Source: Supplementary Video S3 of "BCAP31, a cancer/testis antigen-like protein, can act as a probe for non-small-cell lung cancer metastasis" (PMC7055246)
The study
The authors lower or raise the level of BCAP31, a protein of the endoplasmic reticulum, in three human lung cancer cell lines (A549, GLC-82, PLA-801D) and compare cell behaviour and shape with controls.

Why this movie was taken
It is one of 23 live recordings, one per cell line and condition. By the order listed in the supplement, this one is group AS: A549 cells transiently transfected with BCAP31 siRNA (Lipofectamine 3000). The matching control (AN) is a separate movie. Cells are unlabelled and imaged by digital holographic microscopy (HoloMonitor M4, 635 nm laser). Single panel, shown as a tilted perspective view; grey level reports optical thickness, with the printed scale running from 0 (black) to 14 µm (white). The printed length bar spans 200 µm. The methods state imaging every 15 min for 96 h, but no clock is printed and the file has only about 72 distinct frames, so the interval and time span of this clip are unsure.

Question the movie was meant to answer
How do A549 cells treated with BCAP31 siRNA move, and what are their size, shape and thickness over time?

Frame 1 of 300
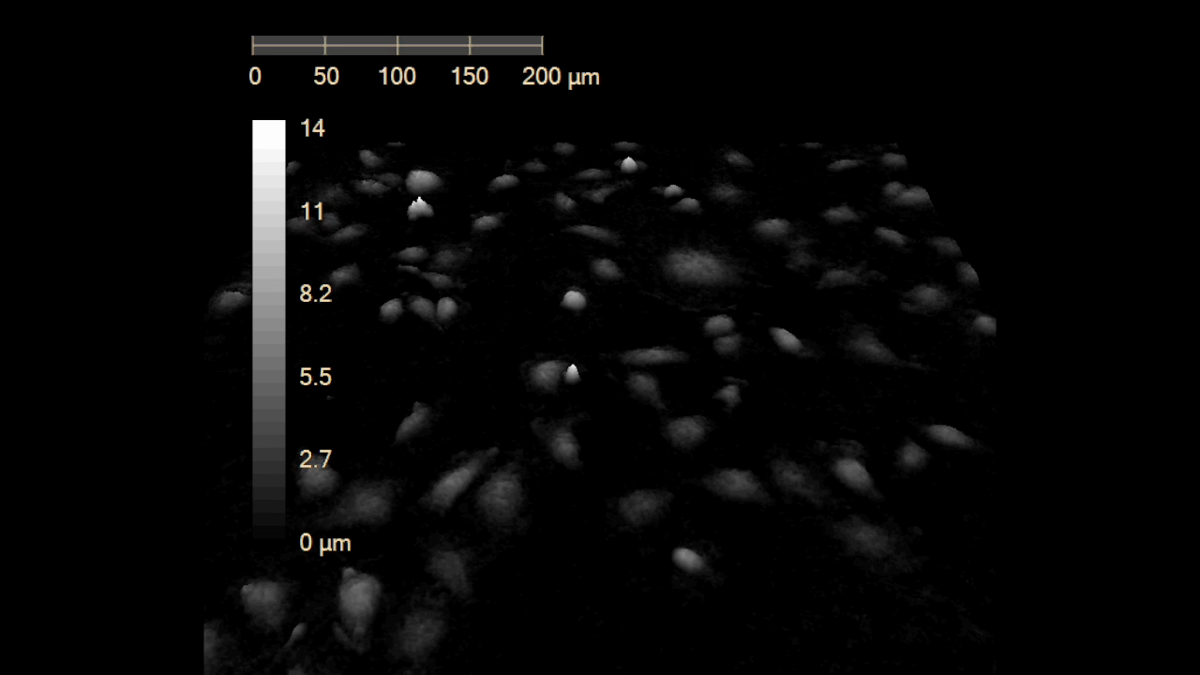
These are A549 cells, an epithelial line from a human lung adenocarcinoma, growing on a flat surface. Such cells normally crawl by pushing out a thin, actin-driven front, gripping the substrate through integrin adhesions and pulling in the rear with myosin; to divide, they round up and then respread. BCAP31 sits in the ER membrane, where other work shows it helps sort and export newly made membrane proteins and takes part in ER-mitochondria death signalling. Lowering it with siRNA could therefore alter adhesion, shape, movement or survival. The hologram reads phase delay, so thickness here mixes true height with how dense the cell contents are, and neither the ER nor the degree of knockdown is visible.

At the start the culture is sparse, with cells single or in small groups and plenty of free substrate to crawl into. Most cells are attached and spread, domed at roughly 3 to 5 µm over the cell body and fading into thin margins. Several are spindle-shaped with a tapered end, which suggests polarity, though one frame cannot show direction. A few are compact and much thicker, some near the top of the scale; these may be mitotic, dying or weakly attached, and only their later behaviour can tell.

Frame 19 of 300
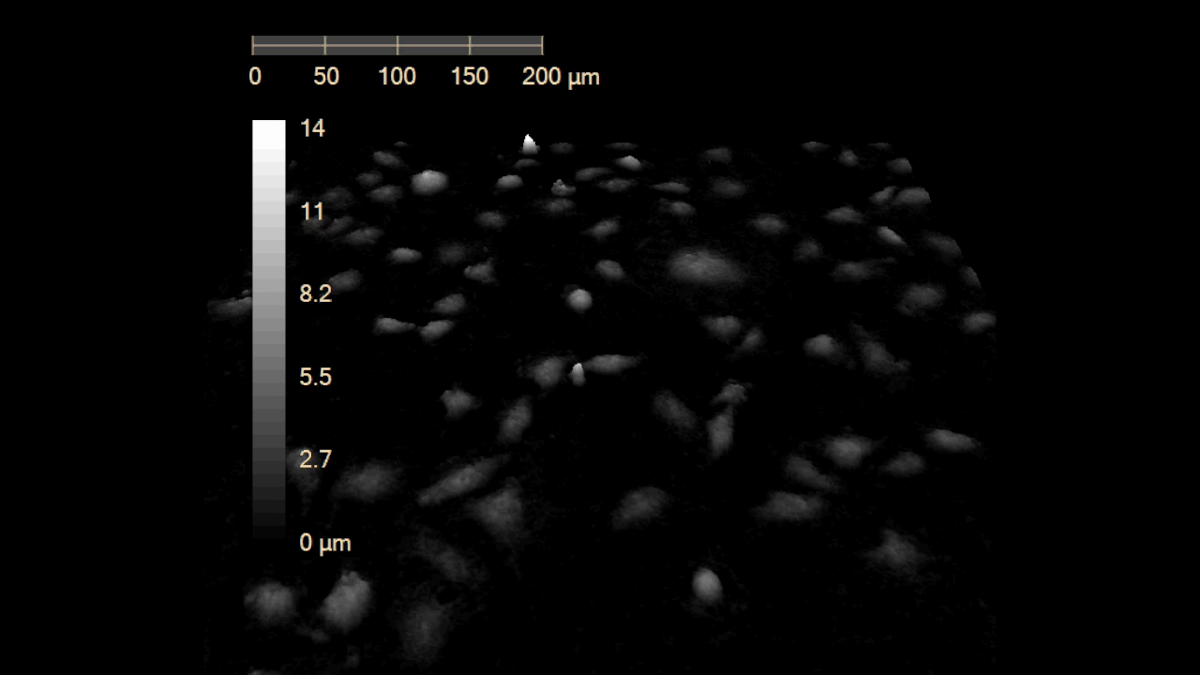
Many of the spread cells are crawling individually, so the cells in this siRNA-treated culture can still remodel their adhesions and change shape. An elongated cell near the centre first shortens and broadens, then stretches out again closer to its neighbour, having moved roughly 29 µm, about two thirds of its length. This fits repeated protrusion and myosin-driven retraction, although thin fronts are hard to resolve here. Two cells on the other side move the opposite way, while the very broad cell farther back hardly moves, so drift of the field does not explain the motion. Such a cell would be fast for A549 at 15-minute spacing, since elsewhere these cells reached a root-mean-square displacement of only 5 µm after 34 min (PMC6841739), but most cells here shift only a few micrometres per recording, so this one cell cannot set the interval.

The thick cells differ. The round central cell neither divides nor respreads, and the compact cell at the front shifts and turns but stays compact. The tallest, jagged bodies at the back disappear and reappear elsewhere, probably loosely attached or dying cells, whose heights may include phase errors. No division can be followed clearly, and without the control none of this can be assigned to BCAP31 loss.

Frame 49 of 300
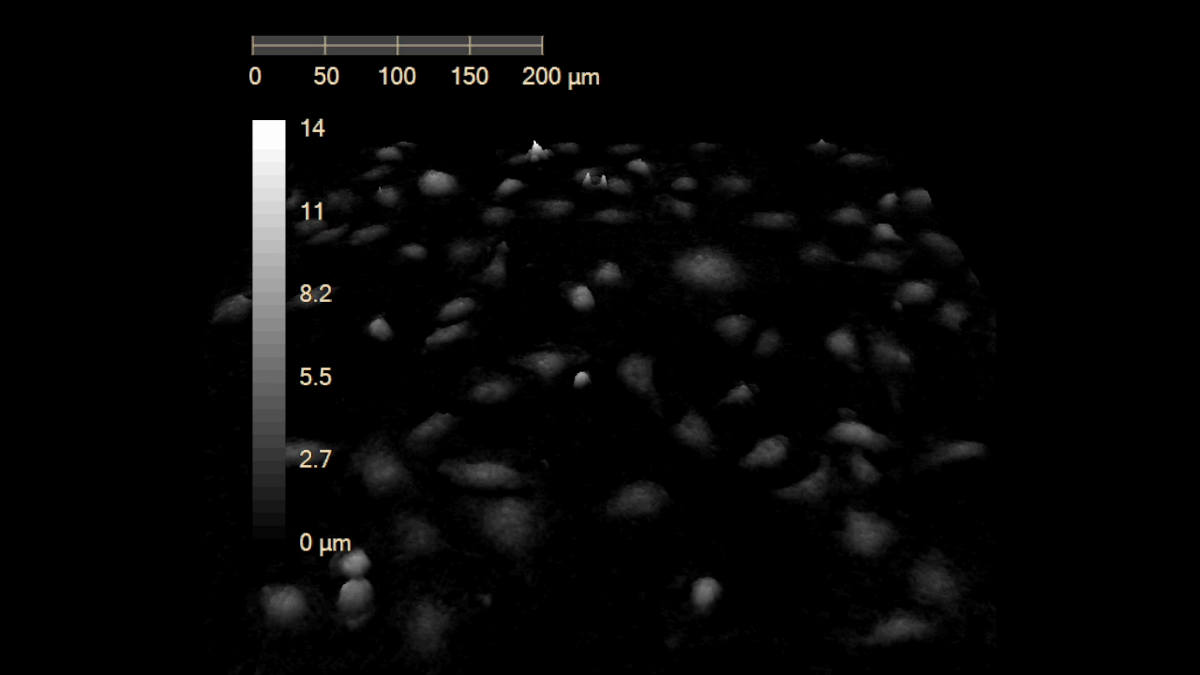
A cell at the near left edge completes a division, so at least some cells in this siRNA-treated culture can pass through mitosis and cytokinesis. Already thick, it pulls in from an elongated shape to a compact, then nearly spherical body, and by the next recording two rounded daughters sit side by side. In other animal cells, mitotic rounding comes from adhesion loss, a stiffer actomyosin cortex and osmotic swelling; an actomyosin ring then pinches the cell in two. Both daughters are thinner at the end, which suggests that they are starting to respread.

Rounding alone is not mitosis, though: one of a pair of cells farther back becomes compact early and stays so without splitting, like the two older compact cells, so arrest, weak adhesion or death remain possible. Elsewhere, spread cells keep crawling in different directions. The cell beside the small bright body shortens, moves away and trails a thin tail, probably a rear still held by adhesions.

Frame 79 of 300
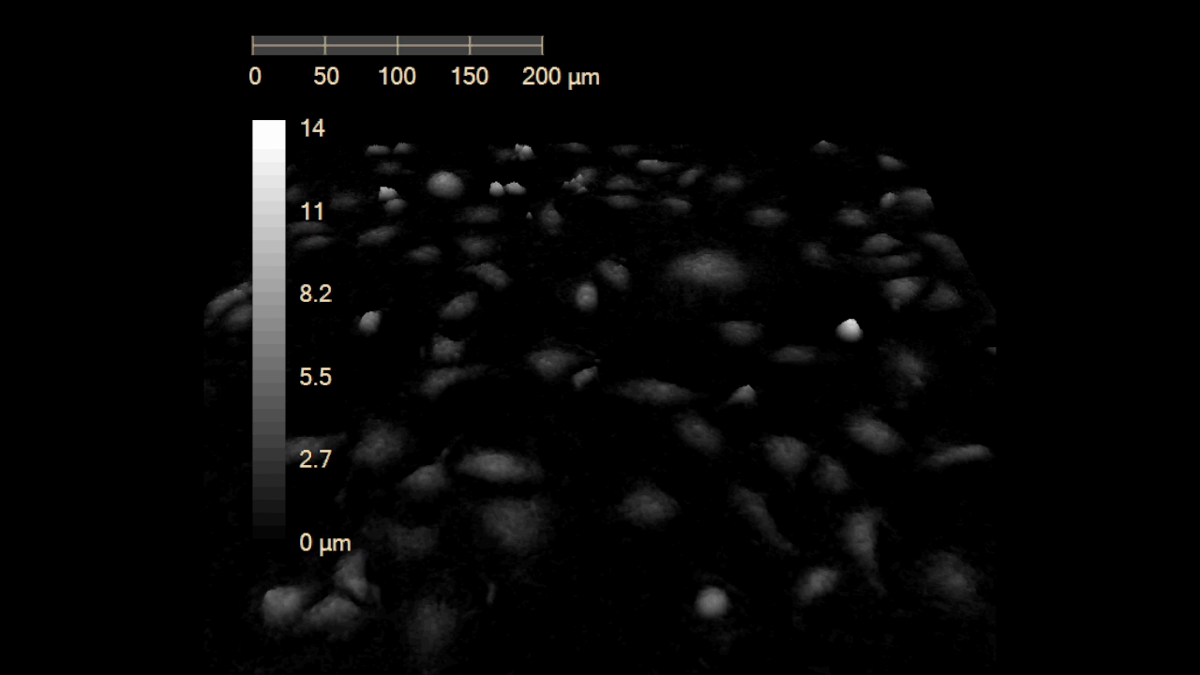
Several cells pass through mitosis in this interval, so division in this siRNA-treated culture is not limited to the one earlier case. At the back left, three cells become round and very thick, and each is replaced by a close pair of bodies, one after another. All three were low, spread cells when the interval began, so the tall jagged bodies seen at the back before are still best read as loosely attached or dying; one of them persists nearby without dividing. The near-left daughters flatten and become angular against their neighbour, as expected when adhesions and actin-rich margins re-form after cytokinesis.

At the right, a moderately thick cell elongates, then rounds to near the top of the scale, probably entering mitosis; whether it divides is not yet visible. The round cell at the front stays unsplit much longer, at only about 6 µm, which fits poor adhesion or arrest better than normal mitosis.

Spread cells keep remodelling: one draws out into a thin, curved spindle, then shortens, probably as an attached end releases and myosin contracts the body.

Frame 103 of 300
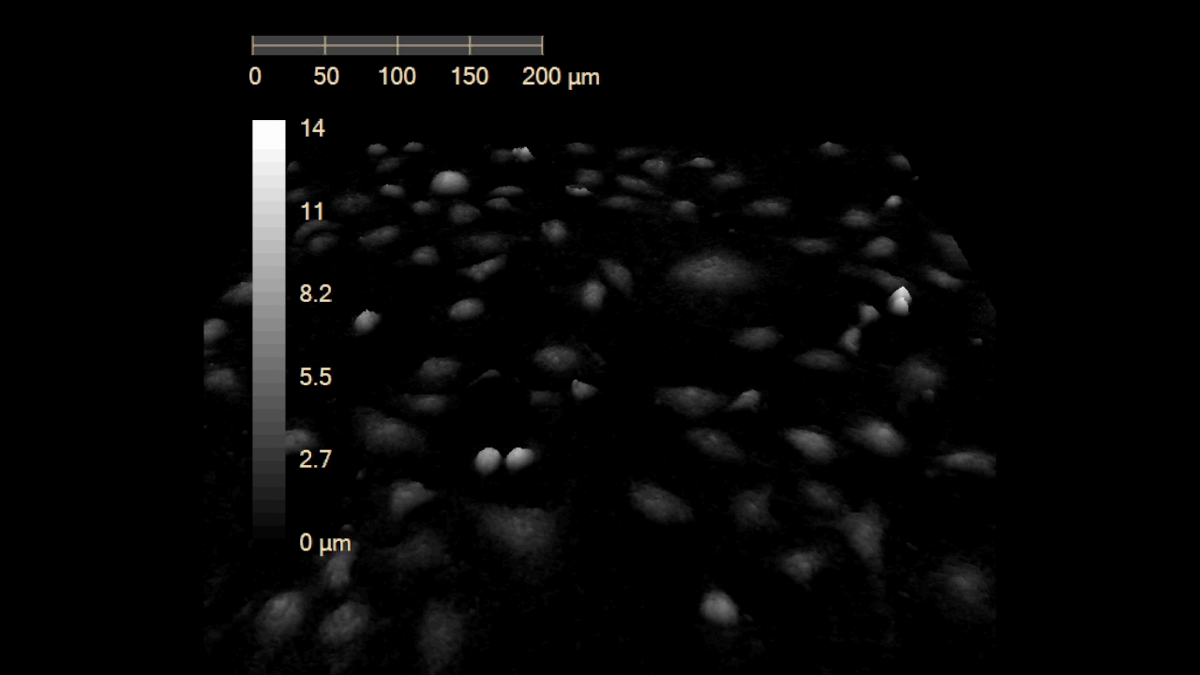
Mitosis continues in this siRNA-treated culture. A spread cell at the left-centre, still elongated at first, becomes a nearly spherical body of about 12 µm within one new recording, then two daughters by the next, which move slightly apart but stay thick. The right-hand cell I suspected of entering mitosis does divide, and its daughters soon thin and elongate, as expected when integrin adhesions re-form. A neighbour then rounds up; it now looks two-lobed, perhaps starting cytokinesis. The tight pairs at the back left have also flattened, supporting their reading as sister cells.

The left-centre cell is seen round and unsplit in only one recording. A549 cells elsewhere took about 30 min from mitotic entry to anaphase (PMC3180452), so this pace fits a spacing of roughly 15 to 30 min and does not call for an hour. The front round cell only shifts and becomes oval.

A spread cell near the new division retracts from a long, thin tail, leaving a strand that may be a detached rear; however, the dark phase halo around the rounded cell could hide a connection. Without the control, these divisions do not show how knockdown affects proliferation.

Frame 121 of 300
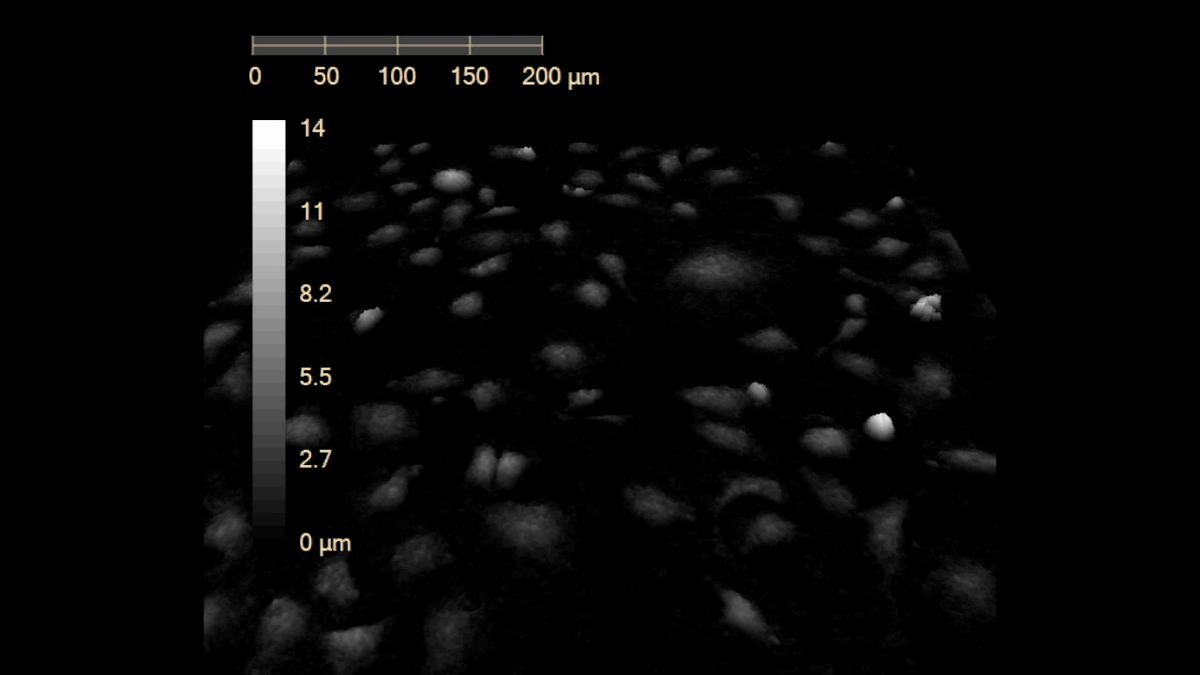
The front round cell finally respreads: after staying compact for most of the interval, it draws out into a thinner spindle by the last recording. Integrin adhesion and actin-driven spreading have probably resumed, so my reading of lasting poor adhesion or arrest was too strong, and this cell was not dying. The left-centre daughters also flatten, lying side by side as elongated cells, as expected after cytokinesis.

At the right, a domed cell becomes a small, nearly spherical body near the top of the scale within one new recording, probably rounding for mitosis, though it has not split. The two-lobed cell behind it shows two smooth lobes, one behind the other, in the first new recording, so cytokinesis probably went at least partway; it then breaks up into radiating, jagged lobes instead of two spreading daughters. That suggests abnormal exit from mitosis or blebbing death, although phase errors could exaggerate the spikes.

Nearer the front, one cell thickens as it moves toward a neighbour, which curves around it, then flattens again. The dark gap between them may be a halo or undetected thin lamella, so contact is uncertain.

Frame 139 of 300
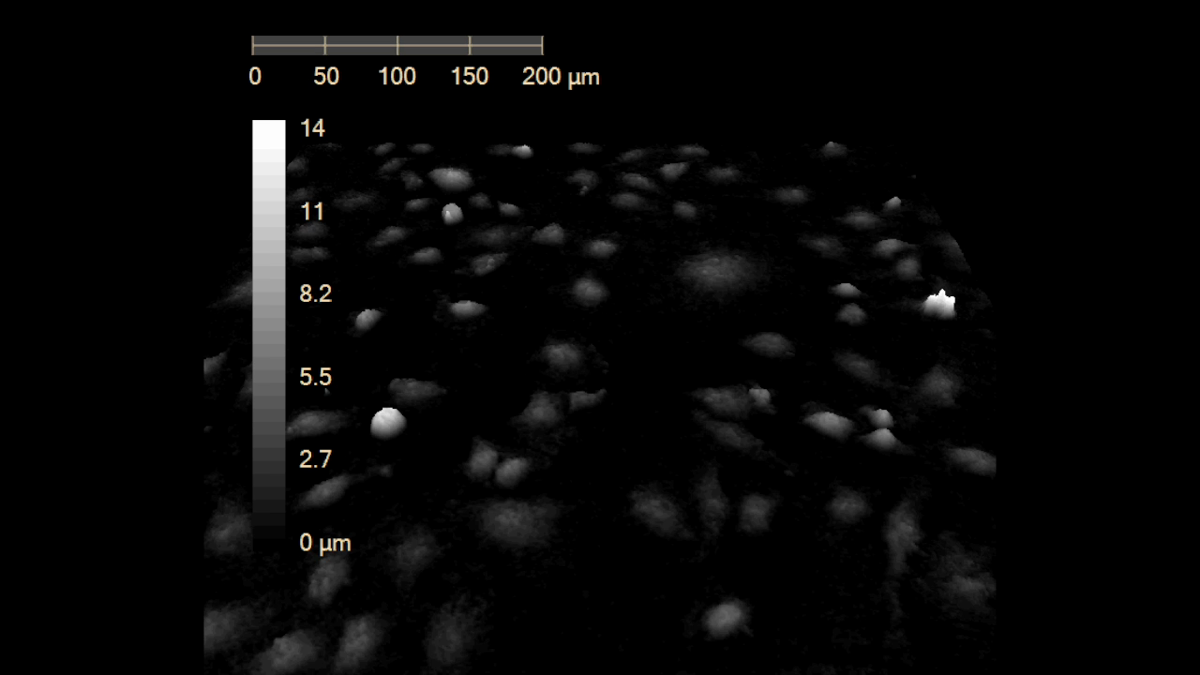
The right-hand rounded cell completes division, confirming that its rounding was mitotic. Two daughters appear in the first new recording, stay thick through the next, then flatten at their bases with thin margins, as adhesions probably re-form. At the left-centre, a broad, flat cell contracts into a thick wedge, then a nearly spherical body near the top of the scale. This is probably mitotic entry, with the cell contents gathered into a smaller footprint; one at the back left also becomes compact. Neither has split yet.

The front cell shortens again into a thick oval, so the respreading I described was not sustained; its adhesion seems to fluctuate. The jagged body at the right gathers into two tall peaks in the first new recording and stays near the top of the scale. The two parts could be daughters of a failed or delayed division, but neither spreads, so death or weak attachment is also possible.

Spread cells keep crawling: the curved cell straightens into a narrow form and separates from its neighbour, so any contact was brief, while another at the right draws in its tail, probably by myosin contraction.

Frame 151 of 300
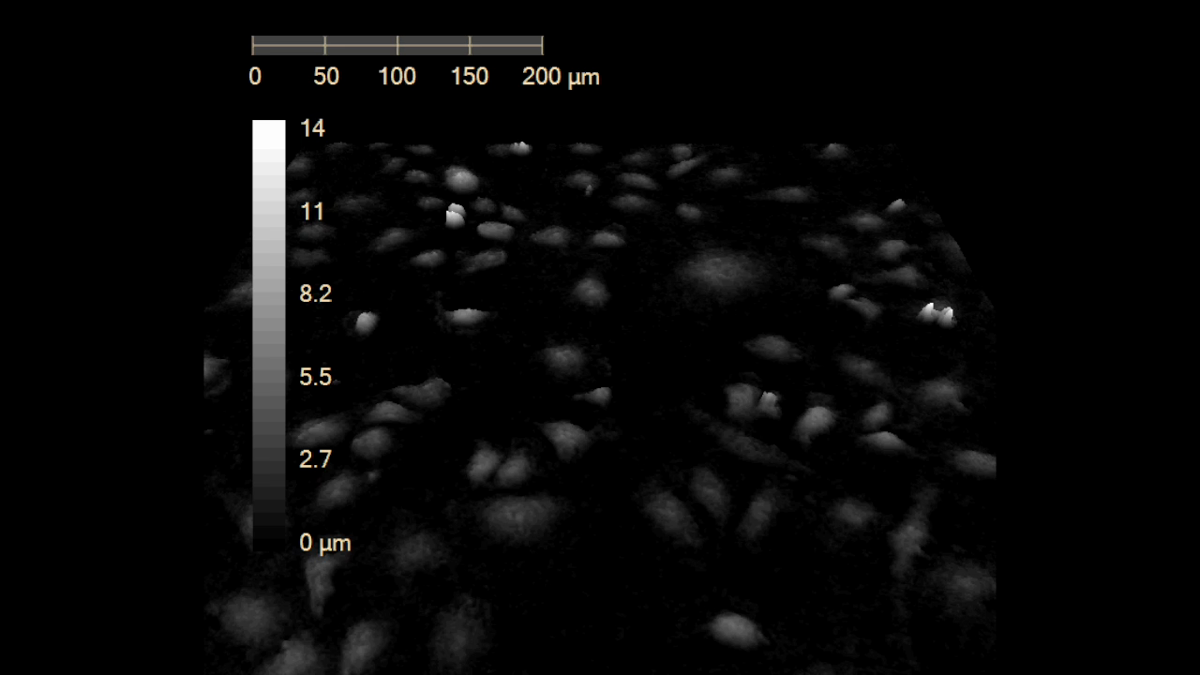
Both cells suspected of entering mitosis divide, which confirms those readings. The left-centre sphere gives two equal, round daughters by the first new recording. By the next they are much thinner and lie against neighbouring spread cells, as expected when cortical tension falls and integrin adhesions re-form. They flatten sooner than the earlier pair nearby, which stayed thick for longer. The back-left cell stays nearly spherical through one recording, then becomes two closely apposed, still thick daughters. A broad, flat cell beside it gathers into a thicker oval; this could be early rounding or only contraction.

The jagged body at the right keeps its two tall, irregular peaks, now a little farther apart. Delayed or abnormal cytokinesis, fragmentation and phase errors all remain possible, and neither part spreads. The earlier right-hand daughters keep thinning and elongating. The front cell lengthens slightly but remains thick, so its adhesion probably still fluctuates.

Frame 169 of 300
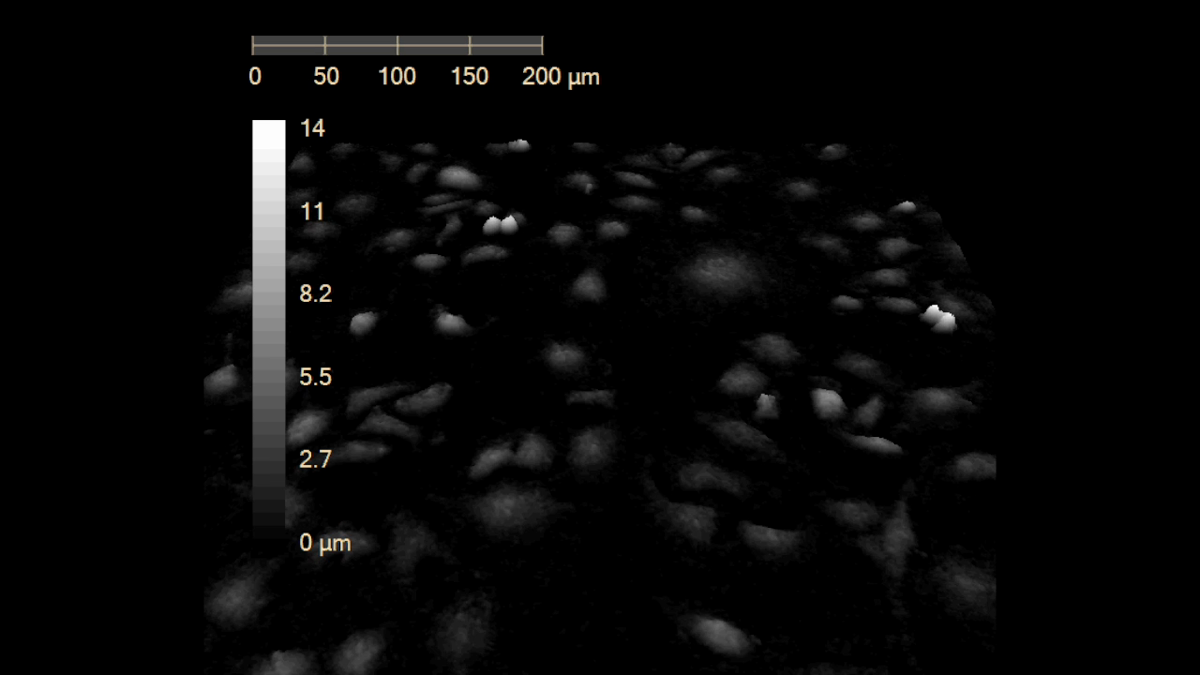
Division continues at the back left. The broad cell I noted gathering into a thicker oval was in early rounding: it becomes nearly spherical, close to the top of the scale, in the first new recording, stays so in the second and has split into two round daughters by the third. The older pair beside it thins within one recording and then draws out, so adhesion and spreading probably resume soon after cytokinesis.

The two jagged peaks at the right shift against each other but stay tall and do not flatten. Since normal daughters nearby flatten within a few recordings, this again favours failed division, fragmentation or death.

Spread cells keep remodelling. In the front-centre trio, one spindle swings broadside, probably as new protrusions form and old adhesions release. Left-side cells become thinner and more angular while staying close together, without merging into a continuous sheet. Behind them, a broad-margined cell pulls into a compact body, and another at the right-centre thickens; contraction or early rounding could explain either.

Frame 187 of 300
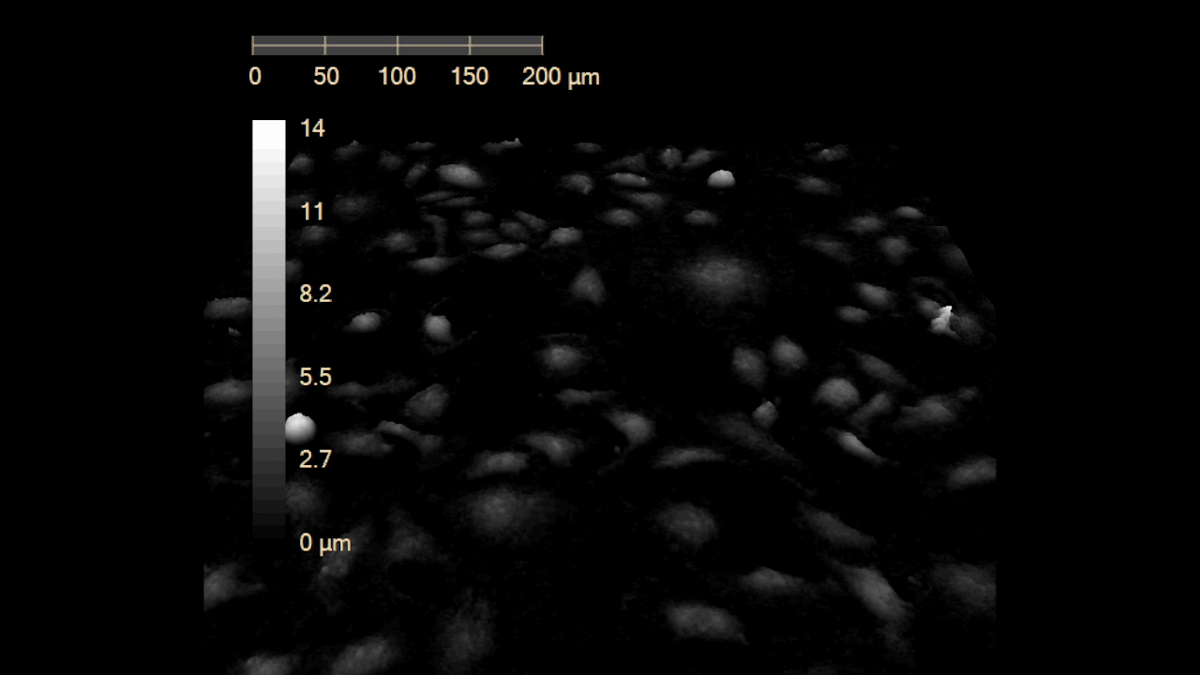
The newest back-left daughters flatten quickly after cytokinesis: within one new recording they drop from near the top of the scale to about their neighbours' thickness, as expected when cortical tension falls and adhesions re-form. Two more cells probably enter mitosis. One in the left-hand group becomes a smooth, very thick sphere by the second recording and stays unsplit in the third; another at the back rounds only in the last.

The thickened right-centre cell instead becomes a moderate dome, broadens against its neighbour and domes again without dividing, so contraction now fits better than early mitosis. The compact cell behind the left group also remains undivided.

Spread cells keep crawling. One in the centre draws in its trailing end and rounds, then moves off as a wedge with a thin strand behind it, probably as rear adhesions release, while a three-pointed cell near the front narrows into a spindle, suggesting that one axis wins over competing protrusions. The jagged right-hand body changes outline but never flattens, still favouring failed division or death. The front cell thins and broadens, so its adhesion seems to be recovering again.

